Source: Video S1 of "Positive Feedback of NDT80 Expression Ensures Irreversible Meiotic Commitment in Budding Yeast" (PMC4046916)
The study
The authors put single Saccharomyces cerevisiae cells (W303 background) into meiosis by starvation, then change the medium in microfluidic chambers at different meiotic stages. They test how the transcription factor Ndt80 affects what the cells do next.

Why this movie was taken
It is an example from the wild-type assay (normal NDT80). A cell in sporulation medium received nutrient-rich synthetic complete medium when it was in prometaphase I, judged by spindle length; the frame of the switch is not given. Green is both Zip1-GFP (synaptonemal complex, a marker of pachytene) and GFP-Tub1 (microtubules), told apart by shape and location. Red is Spc42-mCherry (spindle pole bodies). Fluorescence, as maximum projections of 4 to 7 z-sections, is overlaid on a grey DIC image. Single panel, 25 °C, one image every 10 min for 460 min; about 47 distinct images, each repeated many times in the file. No printed clock or scale bar is visible in the frames supplied. Neighbouring cells are partly in view.

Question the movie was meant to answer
What does a cell do after complete medium is added in prometaphase I?

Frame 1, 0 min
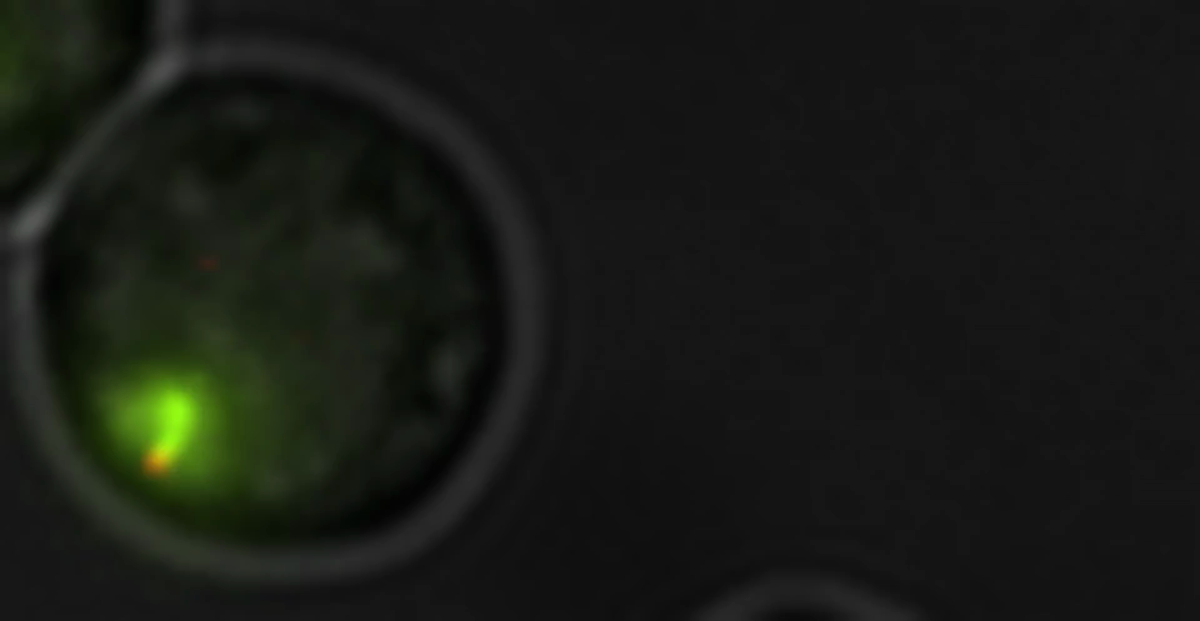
This diploid yeast cell, starved into meiosis, appears to be still in prophase I, probably pachytene, with its spindle not yet built. A hazy GFP patch, about the size of a nucleus, lies near the cortex, consistent with Zip1 on paired chromosomes. A brighter rod within it ends at a single Spc42-mCherry focus. The rod is probably microtubules growing from the spindle pole body, although Zip1 could contribute because both proteins carry GFP. One focus fits duplicated poles still side by side, but a very short spindle with its second pole hidden by the GFP can't be excluded. The cell is round and unbudded.

From other work, Zip1 zips homologues together while they recombine. Ndt80 then switches on the genes for pachytene exit, including the polo kinase Cdc5 and B-type cyclins: the synaptonemal complex comes apart, the poles separate and a spindle forms. Two divisions without intervening DNA replication make four haploid nuclei, which are packaged into spores.

Before commitment, nutrients can send a cell back to mitotic growth and budding; afterwards it finishes meiosis regardless. The experiment asks which side of that line prometaphase I falls on when Ndt80 is normal. Nothing here yet shows a response to nutrients.

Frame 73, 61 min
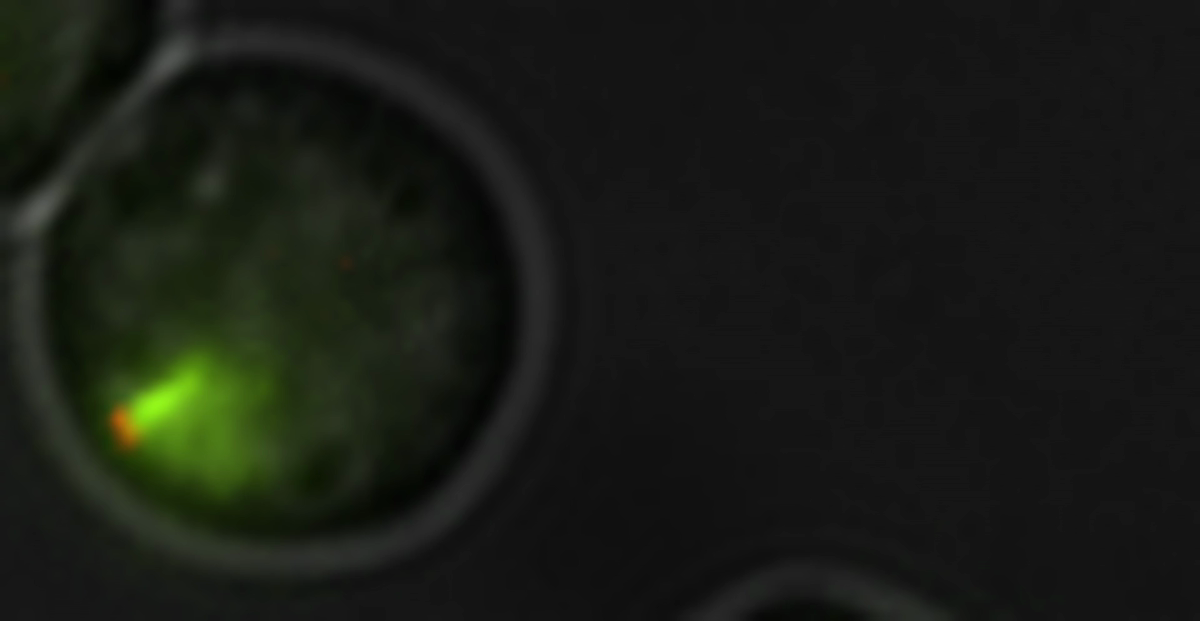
The cell stays in prophase I for the whole hour. The Zip1-GFP haze still fills the nuclear area, so the synaptonemal complex has probably not come apart, and no bipolar spindle has formed. The bright rod keeps running away from the Spc42 signal instead of between two separated foci. It splays into several arms around 31 min, which supports microtubules fanning from one site and weakens the hidden-spindle alternative. By 61 min the Spc42 signal is elongated across the rod's base, as expected for duplicated poles still side by side.

The poles and their array are mobile: they swing to the opposite side of the nuclear haze by 10 min and back by 20 min, then shift again. In other work, prophase nuclei are stirred by actin-driven pulling on telomeres through the nuclear envelope, which may contribute here.

Ndt80-driven pachytene exit is therefore not yet visible. Since medium was added in prometaphase I, the cell is presumably still starved; it remains unbudded.

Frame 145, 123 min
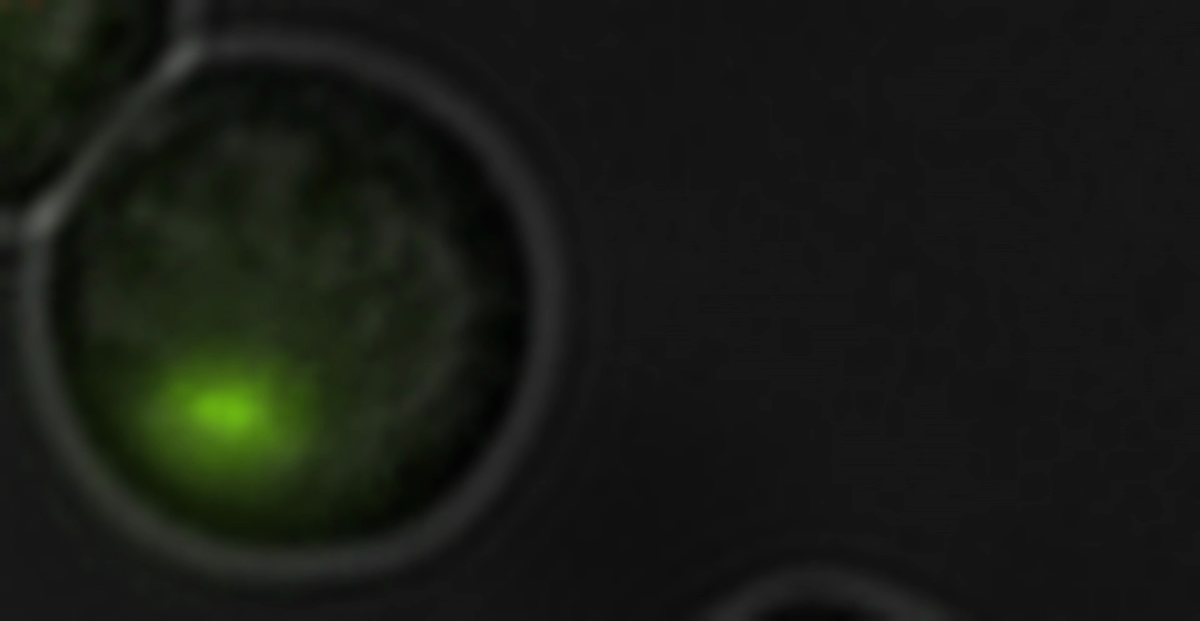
The cell is still in prophase I after two hours, with its homologues probably still held together by synaptonemal complex. Zip1-GFP still fills the nuclear area, and at 82 min it resolves briefly into faint strands away from the microtubule rod, as expected for synapsed chromosomes. Whenever Spc42 is visible it forms one compact site at the base of the microtubules, so the poles have not visibly separated.

That site keeps moving around the nucleus, from the cortical side at 72–82 min to over the Zip1 haze at 92 min and its opposite edge at 112 min. Because the pole is embedded in the nuclear envelope, this suggests the nucleus is rolling in place. Spc42 is missing at 102 and 123 min, but its return at 112 min points to a pole outside the imaged depth. The dimmer, blurred GFP at 123 min could likewise be focus, so it isn't yet evidence of Zip1 loss.

Ndt80's program is probably still restrained; in other work, unfinished recombination can do this through the pachytene checkpoint.

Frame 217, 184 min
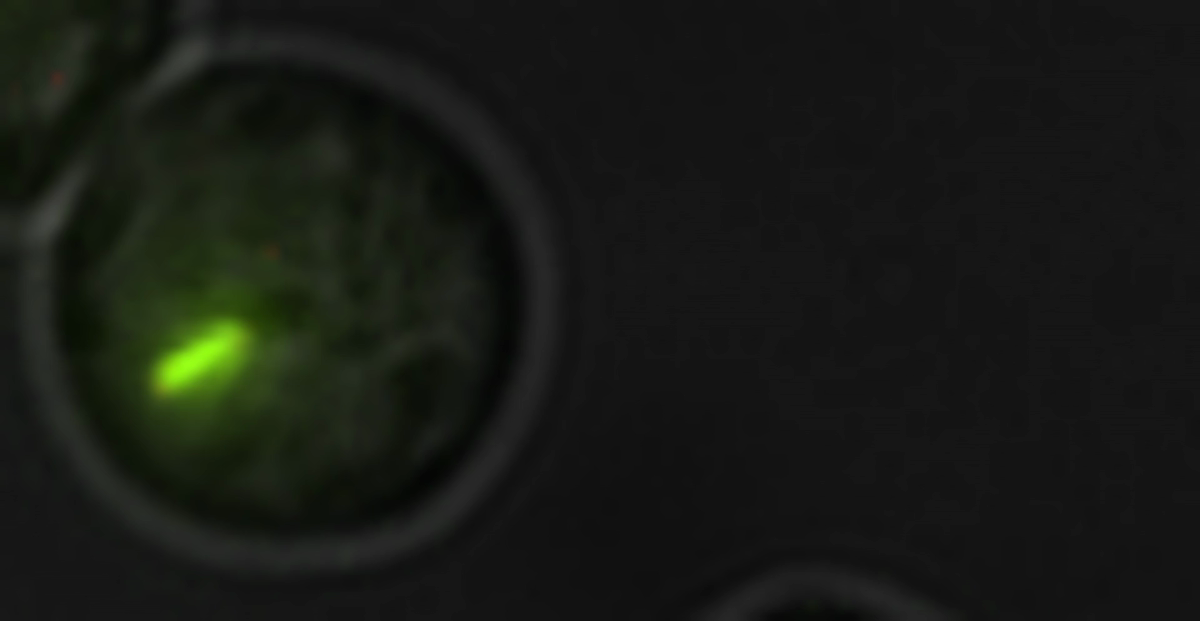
The cell has left pachytene and built its meiosis I spindle, the first visible sign that Ndt80's program has taken hold. At 133 min Spc42 still forms one elongated site at the base of a microtubule fan, but the GFP total has fallen to less than half its 112-min value even with the pole in focus. The synaptonemal complex was therefore probably already coming apart, and the dimming at 123 min may have been its start. By 143 min Spc42 marks both ends of a microtubule bar, so the duplicated poles separated within about 10 min, probably driven by cyclin–CDK and kinesin-5 motors, as known from other work.

Complete medium probably arrived in that same step. Between 133 and 143 min the cell abruptly loses 3–4% of its diameter and recovers only slowly, as if a more concentrated medium drew water out. Companion movies of this study each show one such drop, near the stage named for medium addition. Nutrients would then have reached this cell as prometaphase I began.

The spindle then stops lengthening, staying near a fifth of the cell's diameter while it swivels. Its round profile at 164 min is best read as an end-on view, since a similar length returns by 184 min. This fits prometaphase or metaphase I, with anaphase not begun; no bud has formed.

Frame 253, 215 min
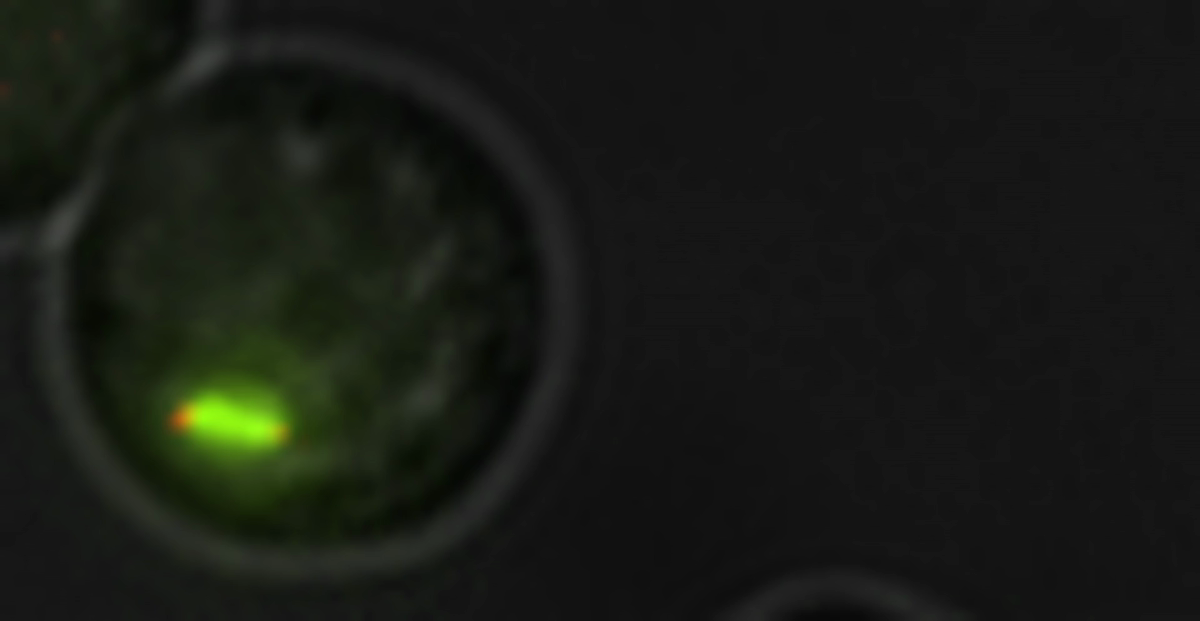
The cell holds in metaphase I, or late prometaphase I: the spindle is bipolar but anaphase has not begun. From 194 min Spc42 caps both ends of the microtubule bar, and the poles stay about a fifth of a cell diameter apart, varying no more than tilt could explain. This steady length, now about 70 min after the poles separated, suggests outward motor forces balanced by kinetochores pulling on homologues linked by chiasmata. In other work, the spindle checkpoint restrains APC/C-Cdc20 until homologues are properly attached, so cohesin stays uncut; neither is reported here.

The spindle swings back and forth, then turns further by 215 min as it moves along the cortex. Yeast keeps its nuclear envelope during division, so the nucleus probably moves with it. The faint GFP halo could be unpolymerised nuclear tubulin, residual Zip1 or blur.

If the shrinkage at 143 min marks the arrival of complete medium, the cell has had about 70 min of nutrients without budding or losing its spindle. A return to growth would need time to restart cell-cycle entry, so this delay doesn't yet show commitment.

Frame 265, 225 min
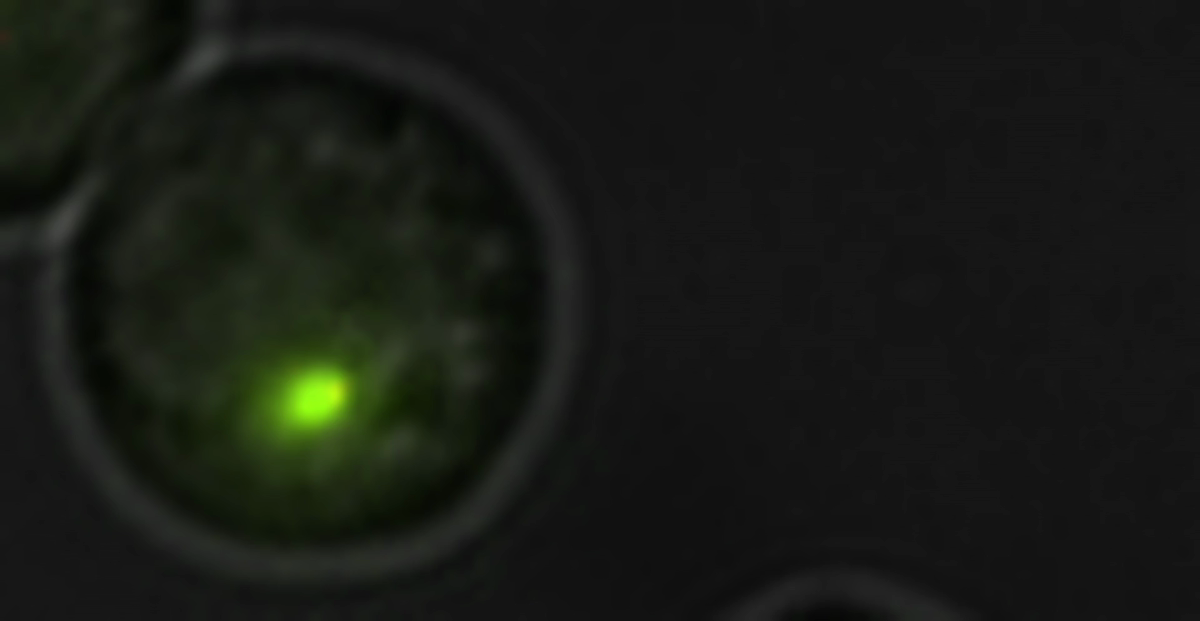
The metaphase I spindle has most likely tipped up toward the viewer and moved inward from the cortex by about a sixth of the cell's diameter, with anaphase still not begun. In one 10-min step the GFP-Tub1 bar shortens to a bright oval about two-thirds of its former length. Spc42 now shows faintly at one end only, as expected if the other pole lies beneath the microtubules or outside the imaged depth. The cell showed a similar compact profile at 164 min and then regained its usual spindle length, so another swivel is the simplest reading, probably with the nucleus turning around it.

True shortening is the alternative, with the poles drawing together if the cell were abandoning meiosis. One projected view can't exclude this, but the microtubules remain bright and compact and no bud has appeared. A return to two separated poles would favour rotation. The cell's response to medium therefore remains open.

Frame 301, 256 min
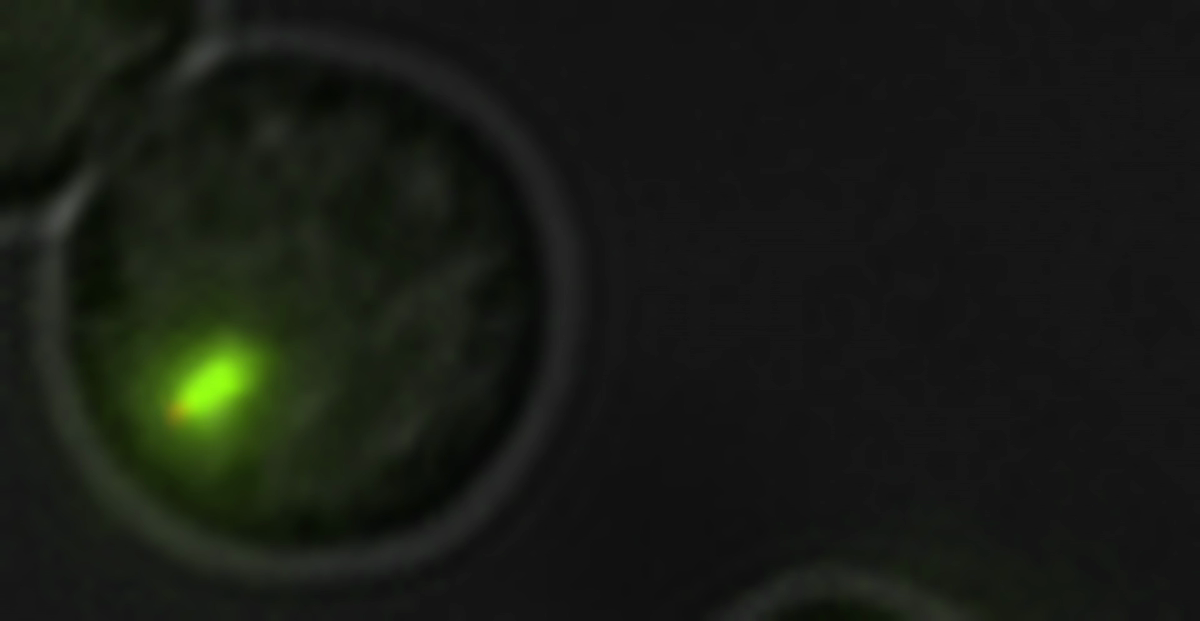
The cell is still in metaphase I, and its spindle has most likely swung through an end-on view rather than collapsed. The GFP-Tub1 oval stays compact at 235 min and is nearly round at 245 min, then reads as a bar again by 256 min, about a fifth of the cell's diameter and close to its earlier length. Spc42 marks the inward end at 235 min, lies over the microtubules at 245 min and caps the cortex-facing end at 256 min. One pole may have swept across, or the two may have come into view in turn. True shortening and regrowth is now less likely, though only one pole is visible.

The spindle has also shifted toward the cortex, probably carried with the nucleus by cytoplasmic microtubules or actin-based movement. More than 110 min after the poles separated, anaphase has not begun, so homologues are presumably still linked. The cell keeps its meiotic spindle and forms no bud, but its choice after medium addition remains unseen.

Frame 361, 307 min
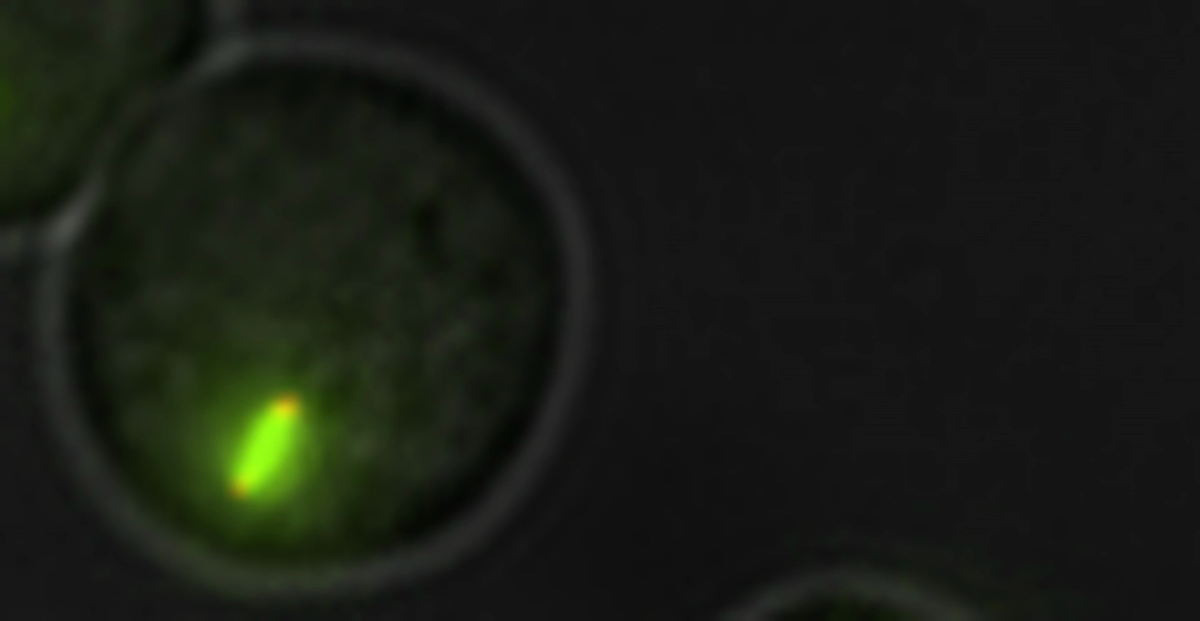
The cell remains arrested in, or slowly passing through, metaphase I: its bipolar spindle is intact and anaphase has not begun. The GFP-Tub1 bar stays near a fifth of the cell's diameter at 266 and 276 min with Spc42 at the cortex-facing end, turns round at 286 min with a hint of Spc42 over it, and is a bar again by 296 min with Spc42 at the inward end. By 307 min Spc42 caps both ends. This return of two separated poles strongly supports the spindle tipping end-on at 286 min, and makes collapse the weaker reading of the compact profiles at 225–245 min too.

The poles have now been apart for over 160 min without sustained elongation. APC/C-Cdc20 is probably still held back, so cohesin keeps homologues linked. Unattached or tensionless kinetochores could explain the delay. A nutrient-induced slowdown is also plausible, because medium probably arrived around 143 min.

The cell's diameter is now about 4% above its value just after the shrinkage, a hint of osmotic recovery followed by slow growth. It has no bud and no spindle disassembly, so it has not yet declared whether it will resume growth or finish meiosis.

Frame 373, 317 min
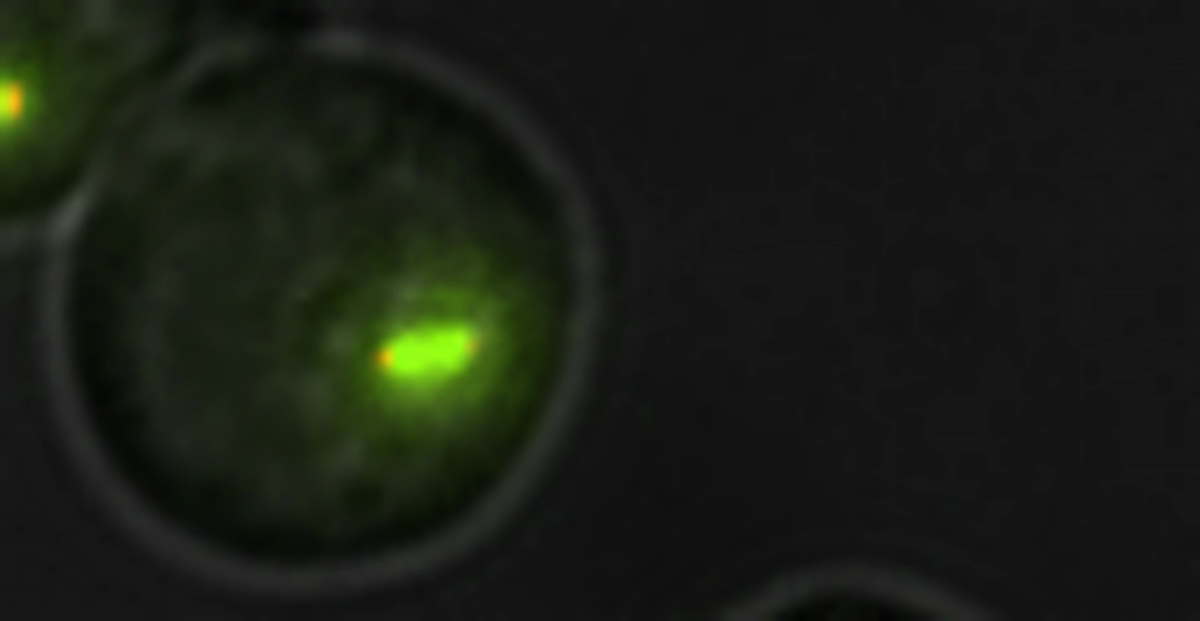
The cell is still in metaphase I, but its whole spindle has been carried across the cytoplasm without entering anaphase. In one 10-min step the spindle moves over a third of a cell diameter to the opposite side of the cell and turns by roughly 50°. Spc42 still caps both ends, and the poles stay just under a fifth of a cell diameter apart, so this is transport rather than elongation.

The diffuse GFP halo travels with the spindle, supporting the idea that the nucleus moves as a unit. Cytoplasmic microtubules pulling at the cortex, or actin-based movement, could do this. The cell rolling in its chamber is another possibility, since its round outline gives few landmarks.

The microtubule bar looks thicker with a slight waist, perhaps two half-spindles seen from a new angle, but this alone doesn't show homologues separating. There is no bud or spindle breakdown, so the cell's fate remains open.

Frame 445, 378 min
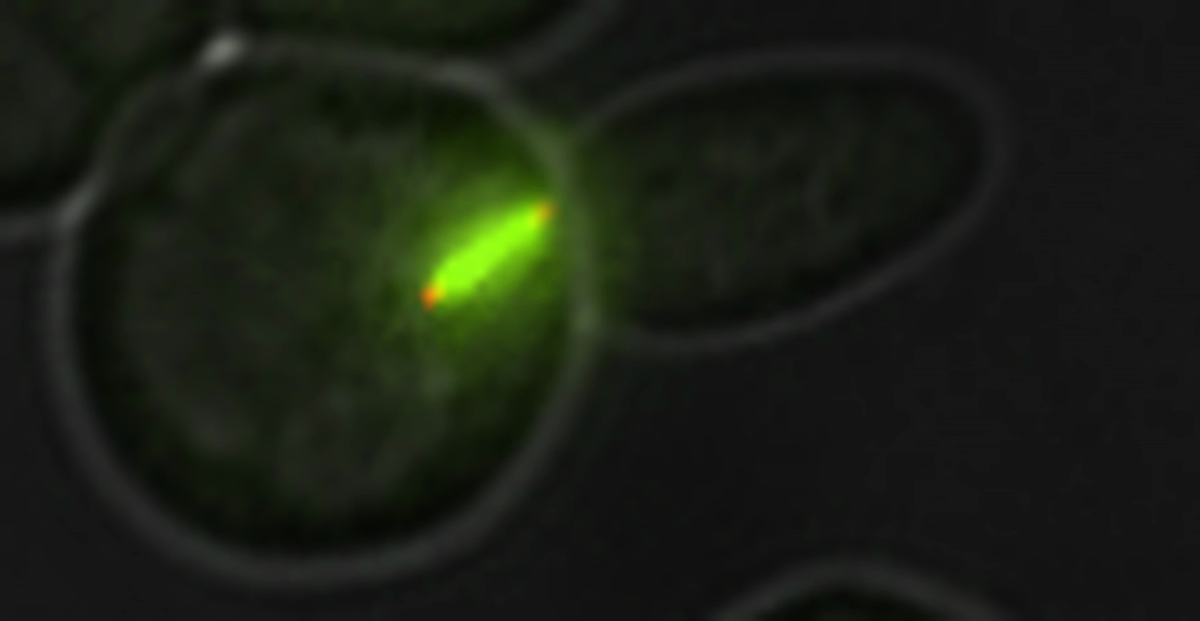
The cell has returned to growth, so it was not irreversibly committed to meiosis when the medium arrived. A bud is faintly visible beside it at 327 min and clear by 337 min, roughly three hours after the probable arrival of medium. By 378 min the bud is elongated, about four-fifths of the mother's diameter. Nutrients probably restored the G1 cyclin–CDK and Cdc42 polarity that drive budding. The long shape suggests prolonged growth at the tip; in other work, yeast returned to rich medium from meiotic prophase also make elongated, pseudohyphal-like daughters (PMC3369947). The neck isn't resolved, but the spindle's behaviour supports the bud being this cell's own.

The meiosis I spindle was not dismantled first: Spc42 still caps both ends throughout. It swivels until about 358 min, then aims at the bud, with one pole near the neck by 378 min, as Kar9 or dynein pulling on cytoplasmic microtubules would achieve. At over a quarter of a cell diameter, it is the longest so far, perhaps early elongation, though a flatter tilt could contribute. Neither chromosome segregation nor entry into the bud is visible yet.

